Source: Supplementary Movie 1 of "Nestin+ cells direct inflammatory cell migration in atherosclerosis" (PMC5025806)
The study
The authors use ApoE-deficient mice on high-fat diet, which develop atherosclerosis, and delete the chemokine gene Mcp1 either in nestin-expressing cells or in endothelial cells. They test what Mcp1 from each source does to inflammatory cell traffic and to plaques.

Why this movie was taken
It is the control for an intravital comparison of leukocyte behaviour in the artery. The mouse is Mcp1 f/f;ApoE-/- (no Cre, so Mcp1 is intact), fed high-fat diet for 5 weeks. The common carotid artery was exposed in the live, anaesthetised animal. Injected rhodamine 6G labels circulating leukocytes, which appear bright in a single greyscale channel (Cy3; 40x objective, 4x4 camera binning). One panel; the printed clock runs from 0 to 46.57 s over 437 frames, about 0.11 s per frame (the methods state 1.7 Hz, which does not match). Scale bar 10 µm.

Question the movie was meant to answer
How do labelled leukocytes behave in the carotid artery of a control mouse: do they move along the vessel, how many, and how fast?

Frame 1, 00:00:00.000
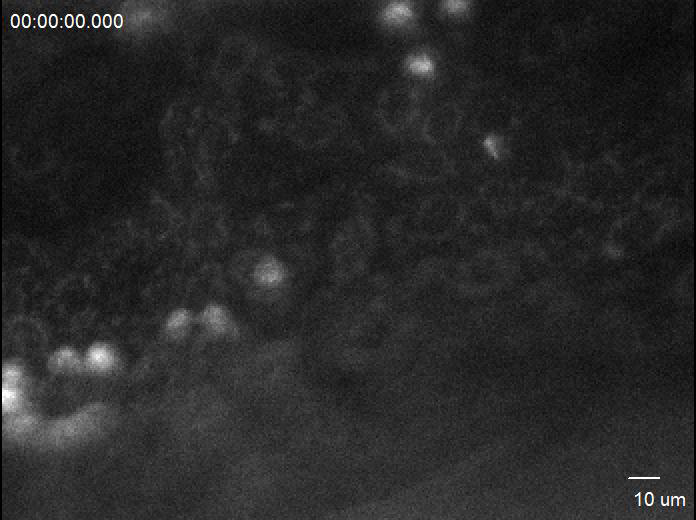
The inflamed wall of the carotid artery is recruiting white cells from fast-flowing blood. In arteries of this kind, hyperlipidaemia activates the endothelium: selectins and VCAM-1 catch passing leukocytes so that they roll, and chemokines then activate their integrins so that they arrest. Mcp1 (CCL2) acts mainly on CCR2-bearing monocytes, both drawing them out of the bone marrow and promoting their arrest at the wall. Here Mcp1 is intact in every cell, so this mouse sets the baseline against which loss of the endothelial or nestin-cell source will be judged.

About ten leukocytes are in view, most of them round and roughly 10 µm across, several in pairs or a cluster. Rhodamine 6G collects in mitochondria, so it labels leukocytes in general and cannot pick out monocytes. Free-flowing cells in a carotid would smear into streaks, so these compact cells are probably held at or near the wall; one frame cannot separate slow rolling from firm arrest. The faint rings, about 10–15 µm wide, are probably resident wall cells with dye around unstained nuclei. The blurred, elongated body beside the cluster lies out of focus and could be merged leukocytes or a small adventitial vessel, which leaves open whether every bright cell is in the carotid lumen.

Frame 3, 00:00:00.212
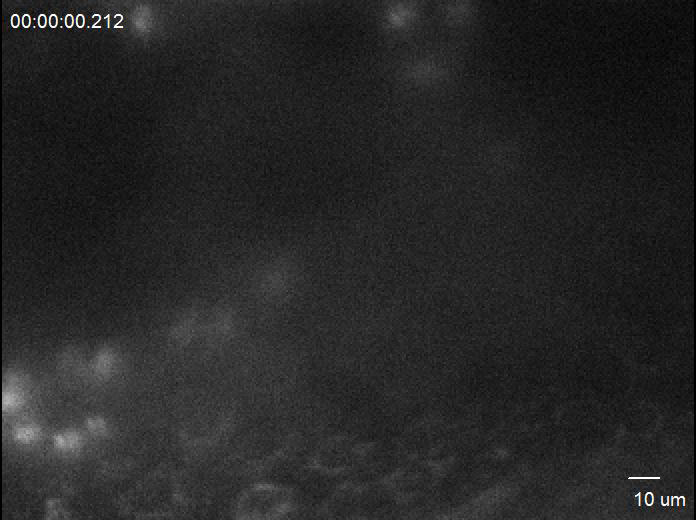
The artery itself moves here, while its leukocytes appear to stay put. Within about a tenth of a second the wall shifts in depth, probably from the arterial pulse or a breath, and carries different cells through the focal plane. The sharp cells along the middle of the wall blur and dim together, while ring-like resident cells come into focus farther along its curve. This fading is therefore defocus, not leukocyte detachment.

The pairs keep their spacing, and the cells that can still be followed share a drift of only about 1–3 µm, as expected if they ride on the tissue. None clearly travels on its own, which favours cells held at the wall over fast rolling, but 0.2 s is too short to prove integrin-mediated arrest.

The elongated body beside the cluster now resolves into about three separate compact cells, so it was most likely merged leukocytes, not a small adventitial vessel. Which side of the endothelium they occupy remains open.

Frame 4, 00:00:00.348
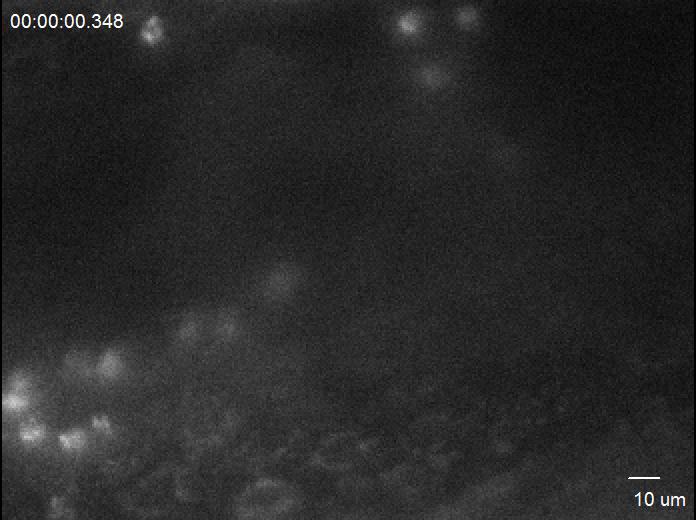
The artery wall is deforming again and carrying the same leukocytes with it. Cells on the upper side shift about 3–5 µm, while those in the lower cluster shift less than 2 µm and slightly the opposite way across the vessel, so the two groups draw a few micrometres closer. This graded, shared motion suggests elastic recoil or tilting of the wall with pulse or breathing. Rolling could cover the larger distance in this time, but neighbours keep their arrangement and the lower ring-like resident cells also shift, so wall motion is the simpler reading. No leukocyte clearly arrives or leaves.

The upper cells sharpen and the paired cells along the middle partly regain definition, supporting defocus over detachment as the cause of their earlier fading. Several leukocytes now show patchy rhodamine 6G with darker gaps, probably mitochondria-rich cytoplasm around unstained nuclei; this detail does not identify monocytes or neutrophils.

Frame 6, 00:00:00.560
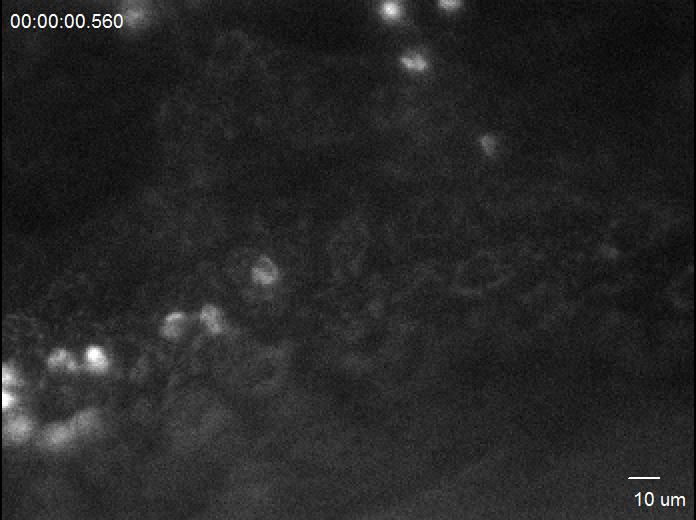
The carotid wall swings back through the focal plane, then slides sideways, with its leukocytes still attached. In the first tenth of a second the change is mainly in depth: the middle pairs and the lone cell beyond them sharpen, while the lower trio merges again into an elongated blur and the far upper cell fades. Over the next tenth, cells on both sides shift about 4–7 µm in the same direction, more in the upper group. That speed, some 40–70 µm/s, could match rolling, but the pairs keep their spacing, so the tissue is probably carrying them. The return to nearly the starting focus suggests a repeated pulse or breathing movement, although one return cannot establish its period.

Ring-like resident cells focus along with the middle leukocytes, placing both at similar depths, in or on the wall. The small cell beyond the upper group was a faint haze before, so it is refocused, not newly recruited.

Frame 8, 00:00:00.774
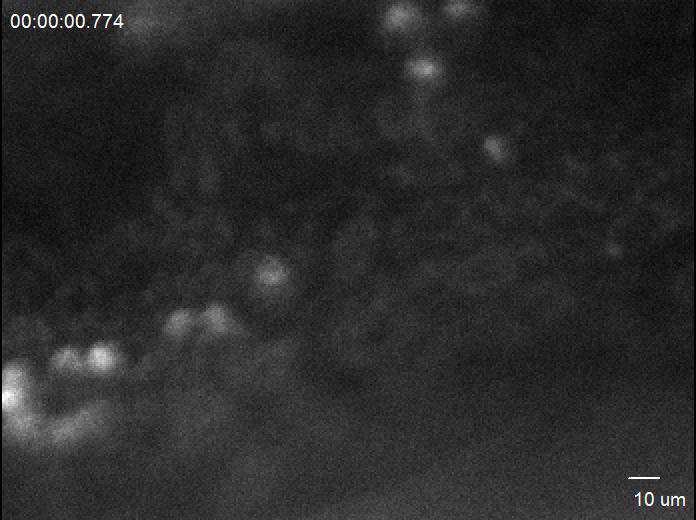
The carotid wall makes another brief sideways and depth movement and then almost stops, with the same leukocytes still in place. Nearly all the shift comes in the first tenth of a second: about 4 µm for the upper leukocytes and 2 µm for the middle pairs. Over the next tenth they barely move. This stop-and-go, graded motion, shared by neighbours that keep their spacing, again fits deforming tissue better than rolling.

The middle cells blur while ring-like resident cells farther up the wall briefly sharpen, much as they did about half a second ago. Such an interval would suit breathing in an anaesthetised mouse. The heart probably beats several times in that span, but sampling every 0.11 s could disguise its rhythm, so a pulse contribution remains possible.

No leukocyte clearly arrives or leaves. Across nearly 0.8 s, rolling at tens of micrometres per second should have broken these arrangements, so firm adhesion or very slow rolling remains likelier.

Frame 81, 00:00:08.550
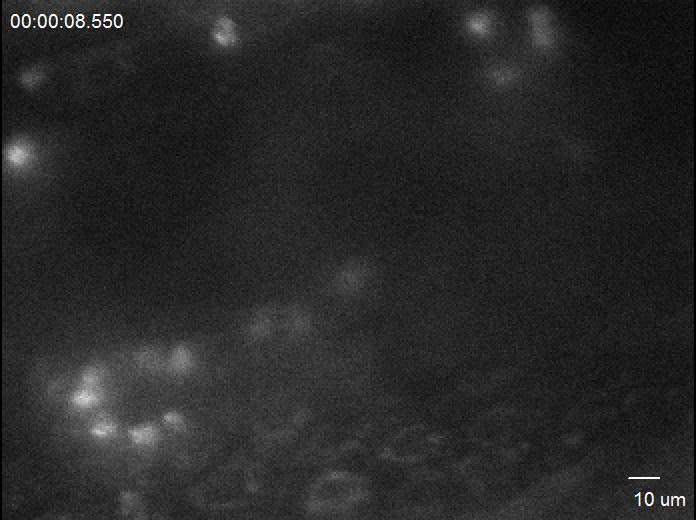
Two kinds of contact now separate in this artery: most leukocytes are firmly arrested, while others roll past them. The lower cluster, both middle pairs and the lone cell keep their spacing to within about 1 µm. They share a shift of about 25 µm along the vessel, most of it in an abrupt tissue movement near 2.3–2.6 s, which also brings the bright leukocytes beyond the cluster into view. Cells held by integrins would stay in register like this; crawling at about 10 µm/min would still be hard to detect.

In the upper group, single leukocytes move against these fixed neighbours, always toward the cluster's end of the vessel. One travels through at about 16 µm/s between roughly 3.2 and 4.7 s. A second enters near 6 s at about 9 µm/s and now lies against an arrested cell, making it look elongated. A faster one overtakes it near 8.2 s, covering about 8 µm in 0.2 s. Such speeds, far below free flow, fit selectin rolling. Beside the cluster another cell jumps about 9 µm in a tenth of a second near 2.5 s and is soon gone.

A streak over 100 µm long at 1.2 s, along the vessel axis, is probably a leukocyte carried freely by the blood at 1 mm/s or more.

The wall's motion recurs every 0.6–0.75 s, which fits breathing and revises my half-second estimate.

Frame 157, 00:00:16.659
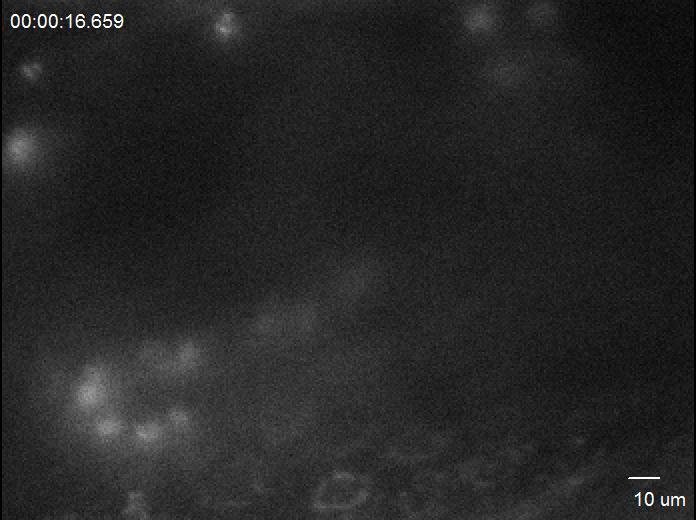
The artery keeps its arrested leukocytes while further cells roll among them. The lower cluster and the pair above it hold their spacing to within about 1 µm after another 8 s, despite many breaths, as expected of integrin-held cells. They are dim now only because the wall lies at a different depth.

The slow cell that lay against the upper group did not bind there. It rolls on past at roughly 9 µm/s, remains distinct until about 9.2 s and is gone from beside its neighbours by 9.6 s. Between about 12.9 and 14.3 s another leukocyte follows nearly the same route at about 13 µm/s, and a faster one briefly runs alongside at about 50 µm/s; both are gone by 14.4 s. Selectin bonds that break and re-form probably slow these cells without holding them, and the repeated route suggests that this strip of endothelium supports rolling.

Just over half a second before this frame, a two-lobed body about 20 µm long, one smeared leukocyte or two together, appears above the pair in a single frame. It is absent a third of a second later at nearly the same focus, so it probably passed along the wall at hundreds of µm/s, faster than the rollers. Cells moving past the arrested ones in the same focal plane make a luminal position likelier for both.

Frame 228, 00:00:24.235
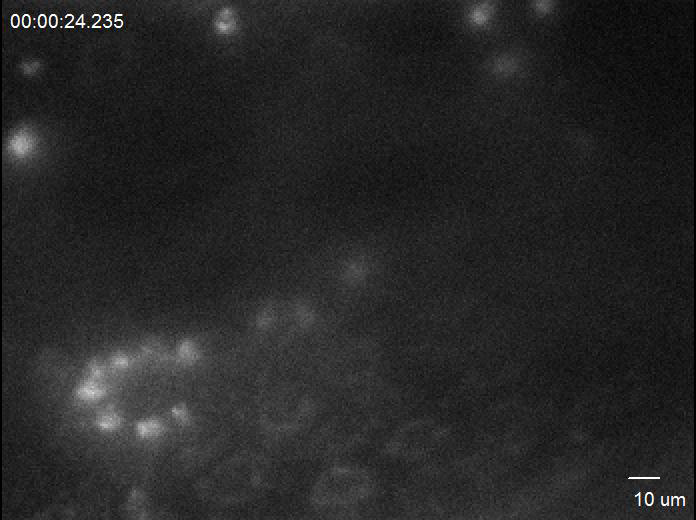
The control artery holds its arrested leukocytes while others keep rolling past, and one extra cell now touches the cluster. Over 7.6 s and about ten more breaths, the lower cluster, the middle pair, the lone cell beyond them and the upper cells keep their places to within 1–2 µm. Integrins are therefore probably holding them against flow.

In the upper group a two-lobed body, perhaps two leukocytes rolling together, enters near 17.2 s and travels about 32 µm in 2.8 s, about 11 µm/s, toward the cluster's end of the vessel. It speeds up as it passes the arrested cells and is gone by 20.7 s. Near 21.7 s one or two cells hop through the lower cluster itself, one of them occupying the gap between its brightest cell and the neighbouring pair, and within about 0.3 s they have gone.

That same gap is filled again in this frame by a compact cell, although it was empty when sharply focused a third of a second earlier. The cell could be tethering to selectins on activated endothelium or to leukocytes already bound there (secondary capture), but the earlier visit makes another brief contact likelier than a lasting catch.

During the breath, ring-like cells sharpen in a continuous sheet alongside the leukocytes; they may be endothelium, which would fit luminal adhesion, though smooth muscle remains possible.

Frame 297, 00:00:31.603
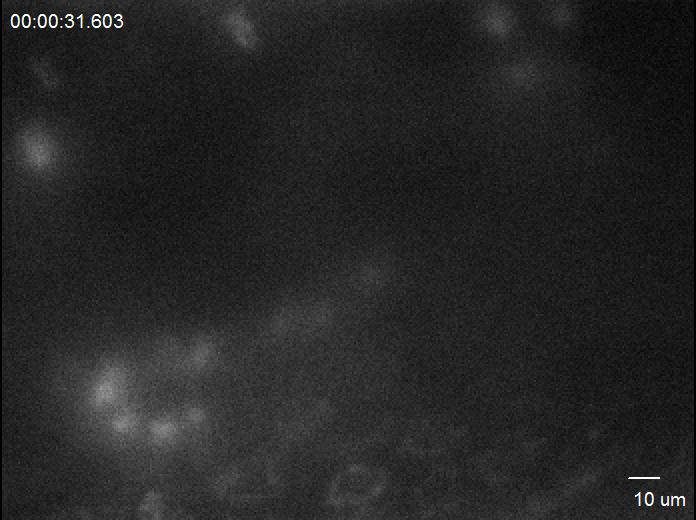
The control artery keeps its arrested leukocytes but lets weakly bound cells skip along the wall from hold to hold. The extra cell in the cluster's gap stays there only about a tenth of a second. It passes the brightest arrested cell at roughly 100–200 µm/s, stops about 29 µm beyond it for half a second, and is gone by 25.8 s.

On the other side of the cluster a second leukocyte appears at 27.1 s, jumps about 15 µm in a tenth of a second, and is then held some 31–33 µm from the brightest cell for about 1.4 s, creeping at only about 5 µm/s before it lets go. Another halts close to that spot from about 29.4 to 30.0 s, then jumps about 12 µm and disappears. Stops of this length, ending in release, suggest selectin or weak integrin tethers that did not mature into arrest. The halting place is about 15 µm from the nearest arrested cell, so the endothelium itself probably holds these cells.

In the upper group a leukocyte that might look newly settled is still moving: it rolls about 22 µm in 1 s and lies about 17 µm from an arrested cell just before this frame. All these cells travel toward the cluster's end of the vessel.

The rest of the cluster, the middle pair and the lone cell hold their places to within 1–2 µm; their present dimness is breathing-related defocus.

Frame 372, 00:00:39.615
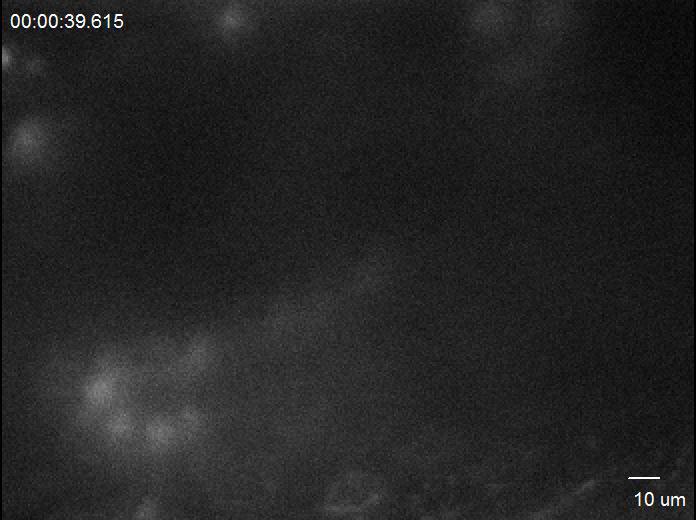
The control artery holds its arrested leukocytes while a steady traffic of cells rolls past them. The cell that lay beside the upper group at the start of this interval did not settle: its place is empty by 31.8 s. Between 31.7 and 32.3 s another leukocyte crosses the open wall near the brightest upper cell, covering about 24 µm in 0.64 s by alternating hops and near-stops, as expected when selectin bonds break unevenly. From 32.8 to 35.3 s several leukocytes enter the upper group in succession at about 16–22 µm/s, bunch together against the arrested cells and are gone by 35.8 s. All move toward the cluster's end of the vessel, probably downstream.

About 0.3 s before this frame, an elongated leukocyte, some 12–15 µm long, appears beside the lower cluster, where similarly sharp focus 0.3 s earlier showed none. Over the next 0.2 s it shifts about 5 µm relative to the cluster, mostly in the last tenth, near 25 µm/s on average; its length may be motion blur or stretching by shear. Defocus now hides its fate. Shortly before, another leukocyte leaves a roughly 30 µm streak near the upper cells in a single frame, implying hundreds of µm/s.

The cluster, middle pair and lone cell keep their spacing to within 1–2 µm after 8 s, so integrins probably still hold them. Rollers passing beside them make luminal adhesion likelier.

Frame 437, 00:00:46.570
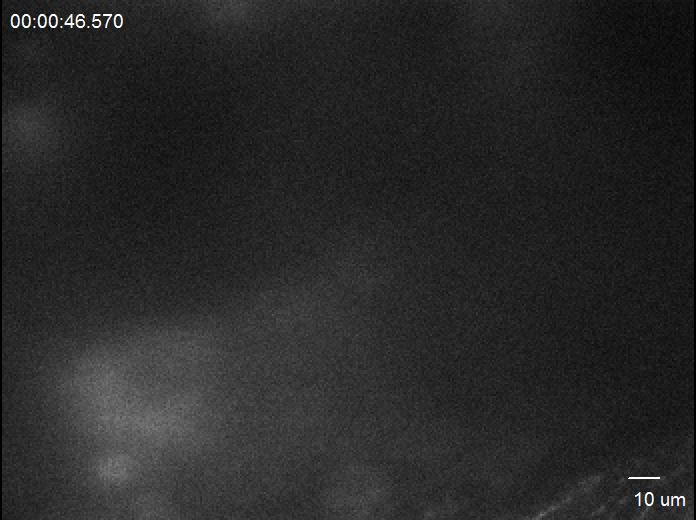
The control artery ends the movie with its arrested leukocytes still in place, rollers still passing, and one more cell slowed at the wall. In the upper group one leukocyte moves past at about 15 µm/s until 41 s and another rolls about 31 µm in 1.3 s near 44 s, about 24 µm/s. Near 43.2 s a cell slides by beneath the cluster, moving about 8 µm in 0.2 s before it is lost. All again go toward the cluster's end of the vessel.

In the last third of a second a compact bright cell appears about 33 µm from the cluster's brightest member, close to where earlier cells halted and let go. The site was empty in sharp focus 0.2 s before, and a blurred glow a few cell widths upstream just before it appears may be the same cell arriving. It then creeps only about 1.5 µm relative to its neighbours in 0.2 s, near 8 µm/s, while the breathing wall carries all the cells sideways. That is slow rolling or the start of a tether; integrin arrest cannot be claimed from so short a view, and earlier cells at this place were released.

The cluster, middle pair and lone cell persist, now blurred by the breath. The two upper cells about 20 µm apart have been there since the first frame, so they are long-held cells, not new arrivals. Arrest and rolling at one site show that this wall faces flowing blood.

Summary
In this hyperlipidaemic carotid, activated endothelium probably slows passing leukocytes with selectins and holds some through integrins. That division of labour is known from other work; this movie shows only cell behaviour. From 0 to 0.8 s, about ten leukocytes ride on a moving wall without separating, and an abrupt tissue shift near 2.3–2.6 s brings more into view. About fifteen then stay in place: in the lower cluster, middle pair and lone cell, spacing changes by no more than about 1 µm from roughly 2.5 s to the end. They therefore meet a 20 s criterion used elsewhere for firm adhesion [PMC3264598], and crawling at 10 µm/min, some 7 µm in this time, would have shown. Breathing takes them through focus about every 0.73 s, which explains their repeated dimming. Alongside them other leukocytes roll throughout the movie, from about 3 s to 46 s, and some halt for 0.5–1.4 s before letting go. No new arrest is established: the cell in the cluster's gap near 24 s and the one beside the upper group near 31.5 s both move on, and the last arrival is seen for only 0.3 s. Mcp1's part is not visible here.

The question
Largely answered. Two populations share this wall. About fifteen labelled leukocytes hold their places, best seen by comparing 0.56, 8.55 and 31.603 s. At least twenty others travel along the vessel in 46.6 s, all those that can be followed going toward the cluster's end, probably downstream. Nine tracked for about 1 s or more in the upper group move at 9–24 µm/s, median about 16 µm/s; others hop at 40–200 µm/s between brief stops, and rare single-frame streaks suggest near-wall cells at hundreds of µm/s and, at 1.2 s, a free-flowing cell at 1 mm/s or more. The kymograph cell seen from about 2.5 s is an arrested one, drifting with the tissue. Breathing, defocus and 0.11 s sampling hide fast cells and break tracks, so the count is a minimum and the speeds favour slow rollers. One control movie cannot show what Mcp1 contributes.

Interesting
First, rollers repeatedly use the same strip of wall through the upper group, and are lost beside its arrested cells. This could mark a track of selectin-rich endothelium or simply the local streamline and the limit of focus. The shared route is clear, its cause unknown; P-selectin and VCAM-1 labelling with flow mapping would test it.

Second, several cells slow, halt or pass close together beneath the cluster, near 2.5, 8.8, 27–30, 39, 43 and 46 s, and those that could be followed were released. The longest halt was about 15 µm from the nearest arrested cell, which favours a sticky patch of endothelium over capture by bound leukocytes, although visits to the cluster's gap near 21.8 and 24 s leave secondary capture through PSGL-1 and L-selectin open. Blocking P-selectin, L-selectin or PSGL-1 during faster imaging would separate these. Mcp1 can strengthen α4β1 binding to VCAM-1 in a monocytic cell line [PMC3656870], so halt duration is a measure worth comparing between genotypes.

Third, ring-like resident cells take up rhodamine 6G and sometimes focus as a sheet with the leukocytes. Rolling in the same plane makes the arrested cells probably luminal, but whether the rings are endothelium or smooth muscle reached through a leaky intima is open. Confidence is moderate for the first and low for the second; CD31 and smooth-muscle labelling, a plasma tracer and respiration-gated optical sectioning would decide.

